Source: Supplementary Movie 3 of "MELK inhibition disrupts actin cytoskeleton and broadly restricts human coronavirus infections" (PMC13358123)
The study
The authors look for host kinases involved in infection by several human coronaviruses, and use the MELK inhibitor OTSSP167 and reduced MELK expression in cultured cells, airway organoids and mice. Part of the work examines the actin cytoskeleton of human liver-derived Huh7 cells.

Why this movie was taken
It is a vehicle control (DMSO, no inhibitor) for live imaging of actin. It is a magnified view (inset 1) of a larger DMSO-treated field. Cells were incubated with the fluorogenic probe SiR-actin (100 nM, 4 h), which labels F-actin (red), before DMSO was added. Single panel, one channel, laser scanning confocal, 63x oil objective. The methods give one image every 2 min for 3 h, while the main text mentions a 4 h observation period; no clock or scale bar is visible in the supplied frames, so the exact time span and scale of this clip are unsure. Many of the file's frames are repeats.

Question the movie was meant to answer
How do the actin filaments in this region of a vehicle-treated cell behave over time, in arrangement, length and brightness?

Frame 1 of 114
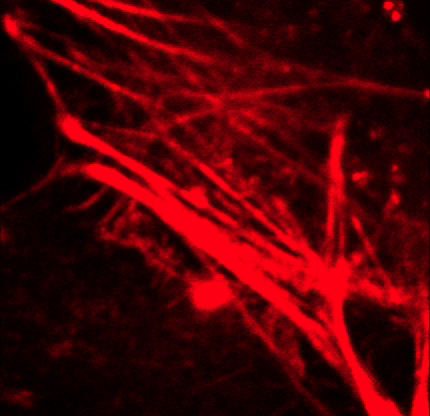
The system is the contractile actin network at the border of a Huh7 cell. The wider DMSO field places this region, about 29 µm across, where that cell meets two neighbours around a cell-free gap, although one actin channel cannot assign every bundle to one cell. In adherent cells generally, actin filaments are crosslinked into stress fibres, myosin II pulls on them, and focal adhesions anchor their ends. Filaments keep turning over inside the bundles, so a fibre lasts only while assembly, tension and anchorage stay in balance. SiR-actin reports F-actin; it derives from jasplakinolide and can itself stabilise filaments (PMC12684325). This vehicle control shows how the network behaves with MELK uninhibited, the baseline for judging OTSSP167.

At the start the network is well assembled and probably under tension. Thick, straight, parallel bundles run along the cell's border and converge with fibres of other orientations on a dense actin node, while thinner fibres cross at a second, weaker junction. Where the cell faces the gap, its edge curves inward between bundle ends, as expected where contractile fibres pull on anchored points. Short, thin projections fringe the main bundle on the side of the lower neighbour, probably filopodia or retraction fibres, and a compact actin-rich body beside it could be a bleb or a membrane ruffle. The thickest bundles are saturated, so changes in their F-actin content may be hidden; the thinner fibres will be more informative.

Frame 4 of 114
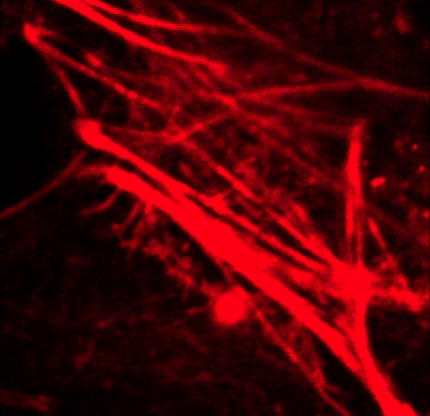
The contractile network keeps its architecture over this interval while its finer actin parts rearrange. Bundle ends, the dense node and the crossing fibres all shift together with almost unchanged spacing, so this is stage drift or whole-field movement and not contraction.

Between the main bundle and the node, the secondary fibres now stand apart with darker gaps, and one that looked continuous is broken into offset segments. Loose filaments there may have been disassembled or gathered into bundles, though a slight focus change could produce the same separation. Near the upper junction, a thin fibre that was faint and patchy is now traceable to where it meets another, through either actin assembly or better focus.

The actin-rich body beside the main bundle becomes rounder and more compact, and sits slightly farther from the bundle, which fits a bleb with a contracting cortex better than a flat ruffle. The short projections persist with modest changes in shape. Nothing suggests loss of tension or anchorage.

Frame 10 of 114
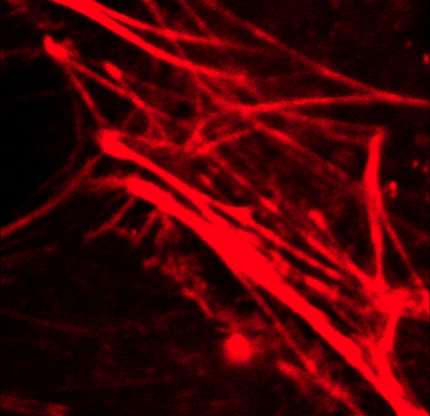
The network is now remodelling locally around the dense node while its main stress fibres hold. Beyond the drift shared by the whole field, the node moves away from the main bundle, and the strut joining them thins and changes angle. Tension on the node has probably become unequal, with fibres on its far side pulling harder or its links to the main bundle releasing. The node also looks less dense, and the two strands rising from it now appear as one, suggesting lateral bundling of filaments.

At the concave cell edge, a thin curved fibre appears between the bundle ends, on the gap side of the straight fibre that marked the edge. Only cell-free darkness lies beyond it, so the cell is probably spreading a thin lamella into the gap, with the arc as its new free edge. In the wider field the gap shrinks by about a fifth since the start, which fits neighbours closing in on it. Thin fibres sharpen elsewhere too, so focus may add to the arc's visibility.

The rounded actin body shrinks and moves steadily away from the bundle. This weakens the bleb reading, since a bleb would stay at its base; a mobile actin-rich protrusion or a detached fragment is also possible.

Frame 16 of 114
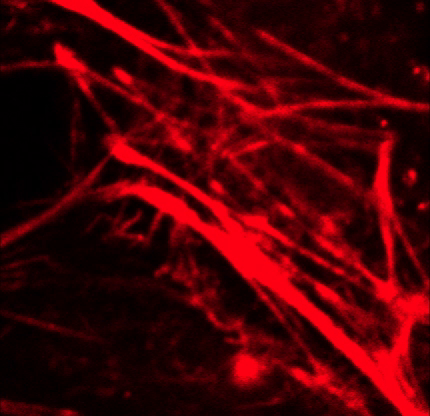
The actin network is consolidating into fewer, thicker tracks while weaker connections are lost. Two strands of the upper bundle join progressively along their length, the fork between them moving far along the cable. This zippering probably reflects crosslinkers and myosin II drawing neighbouring filaments together; in other cells, thin contractile precursors likewise fuse sideways into thick stress fibres (PMC4714978). The same bundle now looks continuous with the central fibre junction, whereas the long thin fibre beyond it fades at its far end and the small struts inside the mesh break up.

The dense node is pulling apart: the lobe holding the upright fibre moves with the field while the rest moves farther, leaving a narrow neck. This supports unequal tension on it.

Around the cell-free gap, the edges are becoming better defined. A barely detectable fibre ending at the nearby bundle tip strengthens steadily along one rim, suggesting assembly or recruitment along a loaded edge, and the curved arc persists, thinner in places, as the free edge of the lamella. The main bundle's blunt end now tapers and curves, and the projections beneath it change from straight to bent and branched, fitting slackening filopodia or retraction fibres.

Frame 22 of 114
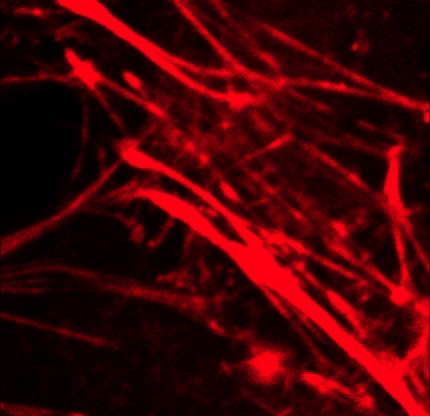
The upper contractile cable has lost its link to the central junction, and its load appears to have passed to neighbouring fibres. It is still continuous with the junction midway through this interval, then ends in a compact, bright tip well short of it. The fibre beyond now meets the cable's thinner branch and a strengthening oblique fibre, at a new junction displaced away from the mesh. Abrupt release followed by a gathered end suggests local rupture or detachment under myosin II tension, although a focal shift could hide a thin remaining link. The consolidation noted earlier was therefore not lasting. The main bundle also splits slightly farther where its secondary strand joins.

Below the main bundle, faint strands strengthen steadily into a long, curved fibre, probably through assembly and bundling, while the wavy actin chain and many bent projections fade. The rounded actin body no longer moves away from the bundle, so its earlier movement was not sustained.

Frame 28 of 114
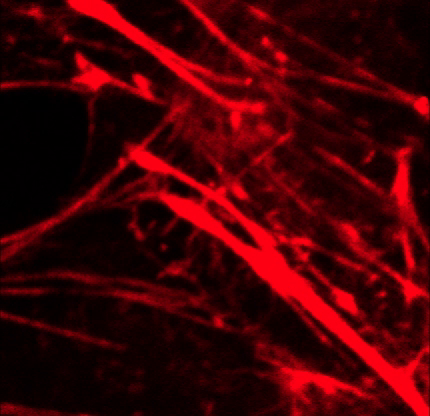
The network keeps losing links at its junctions while its thick bundles hold, so the weak points are the connections rather than the cables. The upper cable's thinner branch now also ends short of the junction it had joined, so the load transfer I proposed earlier did not last. The cable's main tip has not recoiled, suggesting that it is still anchored, perhaps at an adhesion. The upright fibre stays attached to the dense node at first, then a gap opens, completing the earlier necking.

At the main bundle's tip, a fibre toward the central mesh strengthens steadily while the thin link to the neighbouring actin cluster disappears, probably as tension and filaments redistribute. The spindle-shaped actin body beside the bundle shortens as its tail is lost. Below, the curved fibre resolves into two strands, through sorting of filaments or sharper focus. The rounded actin body spreads and joins the adjacent patch, favouring a ruffle-like or cortical structure over a detached fragment.

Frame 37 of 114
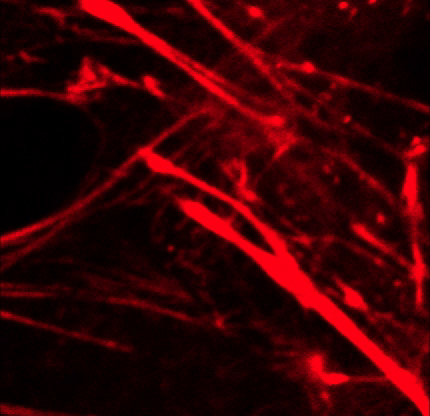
The region is now losing F-actin overall as the network prunes its side connections and folds loose strands back into its thick bundles. The SiR-actin signal here falls by about 15% in some 13 min while the wider field holds steady, so filaments are being disassembled or moved away locally and the loss is not general bleaching. In other cells, stress fibres that lose tension are marked for disassembly (PMC4714978), which would suit a network whose junctions keep releasing.

The thin strand beneath the main bundle shortens steadily until only a bump on the bundle's flank remains, which fits retraction or zippering by crosslinkers and myosin II, with end disassembly also possible. The upper cable's loose branch likewise swings back to lie close beside it.

The upright fibre is again continuous with the dense node, now drawn out along the fibre's axis, so the separation I described at frame 28 was not lasting. The oblique fibre entering that node straightens from a blob-ended track into a rod, suggesting alignment under tension, while its neighbour fades.

Below the main bundle, the spread actin patch condenses into a compact, bent body, and a thin strand now links it to the bundle, favouring a contracting ruffle or cortical patch. The longer curved strand and many projections dim with the general loss.

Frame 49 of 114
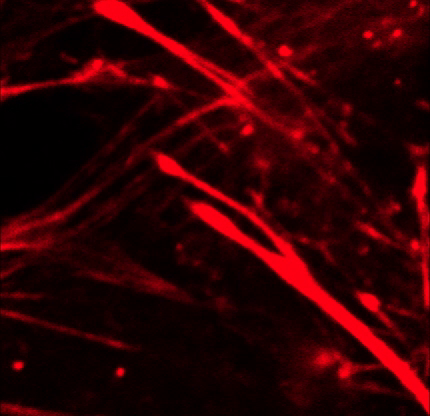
The network is rerouting its connections: the oblique fibre bordering the concave edge releases the main bundle's upper arm and becomes continuous with the upper cable. The link to the arm's tip persists early, then thins and opens late, while the fibre's contact with the cable strengthens progressively. Beyond this new junction the cable dims and its formerly bright tip weakens, so filaments and probably load are now directed into the oblique fibre. The freed arm recoils by less than 1 µm, suggesting that an adhesion still holds it.

Along the edge, the oblique fibre separates into several thin parallel strands, through new assembly or splaying as tension shifts, with focus possibly contributing. The dense actin cluster above the concave edge collapses into a slimmer strand aligned with its strengthening incoming fibre, which fits alignment under pull. Between these two rims the cell-free gap shrinks by almost a third in the wider field, so the bordering cells are still spreading into it.

Elsewhere F-actin continues to be lost, with another 12% or so of the region's signal gone: the long thin fibre near the upright fibre fades away, and the bent actin body below the main bundle divides into rounded foci. The main bundle's flank bump disappears early, consistent with completed absorption.

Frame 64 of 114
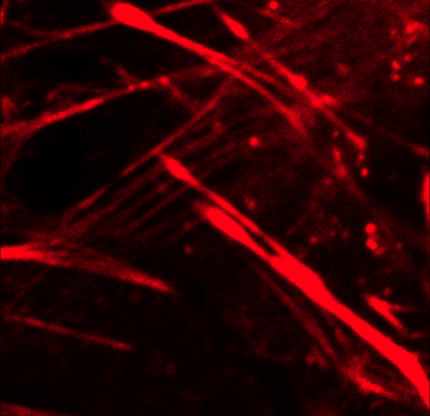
The network undoes its reroute and shares the connection among finer fibres. The oblique fibre's contact with the upper cable holds at first, then thins steadily and is lost, so the load transfer I proposed at frame 49 was again temporary. The fibre becomes part of a fan of straight, parallel strands crossing near the main bundle's upper arm, which fits redistributed tension, though focus may help reveal them. The region's total F-actin signal reaches its lowest level midway and then stops falling, so the long net loss has ended.

The upper cable's end splays into two strands, while the main bundle's arms draw together, probably through crosslinking and myosin II pull; bundling and unbundling thus coexist. Above the concave edge, the lumpy cluster straightens into a taut fibre that now reaches toward the upper cable. Beneath it the cell-free gap loses about half its area as weakly labelled cytoplasm fills in behind the rims; epithelial gaps elsewhere close by such crawling and by tension in actin cables along their edges (PMC4510701).

On the gap's other side, diffuse filaments condense into a tapered bundle, consistent with assembly and alignment under load. Below the main bundle, the rounded foci disperse and a thin parallel fibre with an elongated end emerges; whether it reuses their actin is uncertain.

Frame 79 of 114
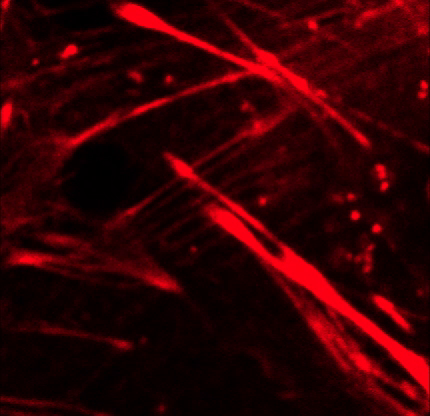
The network is drawing its separate fibres together at the end of the upper cable, another reversal of the splaying seen at frame 64. The cable's lower strand fades while its tip closes on the neighbouring beaded fibre, until the two meet in a dense node. The fibre above the concave edge strengthens progressively into this node and straightens as its side strands break into isolated foci. Crosslinking and myosin II pull probably bundle the connected filaments, while unattached links disassemble.

The oblique fibre shifts steadily from the main bundle's arm tip to a crossing behind it, leaving the tip projecting freely. This sideways glide suggests the two merely cross, so the tip may never have been firmly joined to it.

Between the upper fibre and the oblique fibre, a thin sheet with weak F-actin spreads over the cell-free gap and leaves only a small, rounded opening. The opening is smallest near frame 70, at roughly 10 µm², and barely changes afterwards. Neighbouring fibres stay sharp, so this is better explained by spreading lamellae than by focus. The tapered bundle beyond it loosens into several strands, whereas those beneath the main bundle thicken into a broad parallel band, probably through assembly and alignment.

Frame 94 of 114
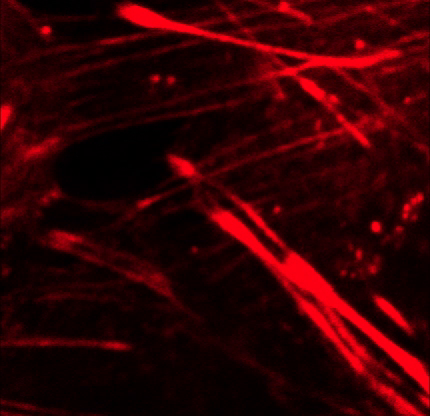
The upper cable switches partners again: it leaves the beaded fibre and joins a new thick arm running the other way along the fan of fine fibres. The arm starts as faint strands beyond the dense node, thickens quickly midway, and the cable bends into it as the node slides outward, which fits recruitment and zippering of filaments along a newly loaded line. The beaded fibre then separates from the node and breaks into segments, yet its far end hardly moves, suggesting an adhesion still holds it.

The cell-free gap now reopens. The sheet beside the upper arm's tip drops early from weak F-actin to the darkness of bare ground, and the opening nearly doubles to about 25 µm² and elongates, so the lamella has withdrawn on that side and left the tip at a free edge. Over the same interval the fibre above this edge breaks midway, then fades to thin parallel strands, so its strengthening at frame 79 was temporary. Losing that fibre may have let the edge pull back, although the order is too close to tell.

Beneath the main bundle, the broad band condenses into tight, separate strands, probably through crosslinking and tension, while the link to the upper arm's tip thins. The tapered bundle loses strands and dims.

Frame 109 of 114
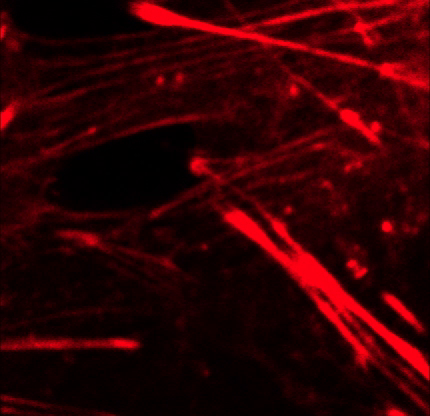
The upper cable pulls straight into a new load path. Its bend into the thick arm flattens progressively, most clearly midway, as the far end swings the other way and the node slides outward, so the partner I described at frame 94 was temporary. A fan fibre crossing the cable strengthens late, perhaps sharing load. The beaded fibre briefly regains continuity, then its thickest segment moves toward its steady far end, leaving a thin trailing link; this supports an adhesion there, with myosin II probably pulling filaments toward it.

Around the cell-free gap, which widens a little further, the strands lose their link to the upper junction and merge into one curved arc, as expected for a contractile edge under line tension. The main bundle's upper-arm tip is drawn back by about 1 µm and rounds up, so its anchorage at this free edge is yielding or sliding.

The main bundle holds, but strands beneath it thin and fray. A separate horizontal fibre, across the border from the main bundle and probably in the neighbouring cell, brightens steadily by more than half, probably by recruitment or assembly. On the main bundle's inner side, puncta gather into a compact body; they could be actin-coated vesicles or probe-laden endosomes.

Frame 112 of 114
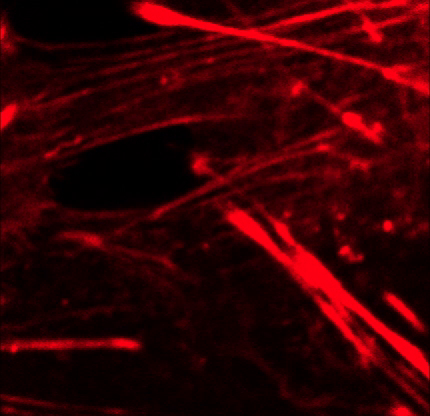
The network keeps its main stress fibres loaded while its fine links go on turning over. In this short step, about 4 min, the main bundle and upper cable hardly change, the separate horizontal fibre brightens slightly along with the field, and the curved arc over the cell-free gap persists, as expected for an edge under sustained tension. The fan fibre crossing the cable remains strong, modestly supporting load sharing.

The thin strand joining the main bundle to its upper-arm tip dims further where it passes behind the crossing fibres but can still be traced, so severing or disassembly is incomplete. The tip moves no more than about 0.3 µm, so an adhesion may again hold it after its earlier retraction. One oblique fibre beside it becomes more continuous and now reaches a small actin cluster, suggesting bundling or recruitment, though focus may contribute.

The beaded fibre loses its connection beyond a small punctum, but its thick segment stays in place, again fitting anchorage. Next to the gap, a short straight fibre becomes wavy, consistent with lost tension. The compact body beside the main bundle shifts and changes shape while a neighbouring punctum barely moves, so a mobile actin-coated vesicle or endosome cluster remains plausible.

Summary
Actin filaments, crosslinked and probably pulled by myosin II, form thick bundles joined by finer links at the border of a Huh7 cell, beside a cell-free gap shared with two neighbours. The wider DMSO movie carries a clock: frames 1–112 span about 3 h, in 38 distinct images nearly 5 min apart. At frame 1, bundles and oblique fibres converge on a dense node. By frame 16, the upper cable's strands have zippered together and the node is pulling apart. Between frames 16 and 58 the cable loses its link to the central junction, side strands fold back or disappear, and the region loses F-actin. Between frames 37 and 94 the cable changes partners repeatedly, joining the oblique fibre (49), the beaded fibre (79) and a new thick arm (94), each temporarily. Meanwhile the bordering cells spread until the gap almost closes (70), then it partly reopens (82–94). By frames 109–112 the cable runs straight across a fan of fine fibres, a curved arc borders the gap, and a separate horizontal fibre has brightened. The main bundle persists throughout, although its upper arm's link to its tip thins. Assembly, crosslinking, tension and anchorage probably drive these changes together.

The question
The movie largely answers this for one region. Arrangement is clearest: the main bundle and upper cable persist from frame 1 to 112, while a converging mesh gives way to fewer bundles crossed by fine parallel strands (1, 37, 79, 112). Length changes both ways: side strands shorten or vanish (37), whereas the cable's continuous path extends (109–112). Brightness falls first: the region's signal drops by about 40% by frame 58 (about 90 min), then stays roughly level, while the whole DMSO field rises by about a fifth and then holds. The loss is therefore local and not general bleaching, and it remains after drift correction. The rise elsewhere may include continuing probe uptake, since SiR-actin labels cells slowly (PMC12684325). Later changes are mixed, with the horizontal fibre strengthening and the tapered bundle dimming (79–112). Saturation hides changes in thick bundles, focus is uncontrolled, and many images are averages of two neighbouring time points. One vehicle-treated region cannot show MELK's role, and SiR-actin may itself stabilise filaments.

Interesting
1. Fibre ends hold better than their links. The upper-arm tip recoils less than 1 µm when the oblique fibre releases it (37–49) and stays until frame 94, but is drawn back about 1 µm by frame 109, after the lamella beside it withdraws. Adhesions may hold such ends until the surrounding cell edge leaves. I am confident of the movement, less so of the cause. Paxillin or vinculin co-imaging and laser cutting could test this.

2. The cell-free gap closes from about 160 to about 10 µm² by frame 70, then reopens to about 30 µm² beneath a curved arc. It is as dark as bare ground and enclosed by three cells in the wider field, so its identity is fairly secure. Whether lamellar spreading or edge tension dominates is not clear. A membrane marker would show which cell advances, and brief myosin II or Arp2/3 inhibition would separate the two.

3. Bright puncta lie on the inner side of the main bundle, and some gather late into a mobile compact body (109–112). They could be actin-coated vesicles or endosomes holding the probe; confidence is low. Rab5, Rab7 or LysoTracker co-imaging, with LifeAct expression instead of SiR-actin, would separate these possibilities.

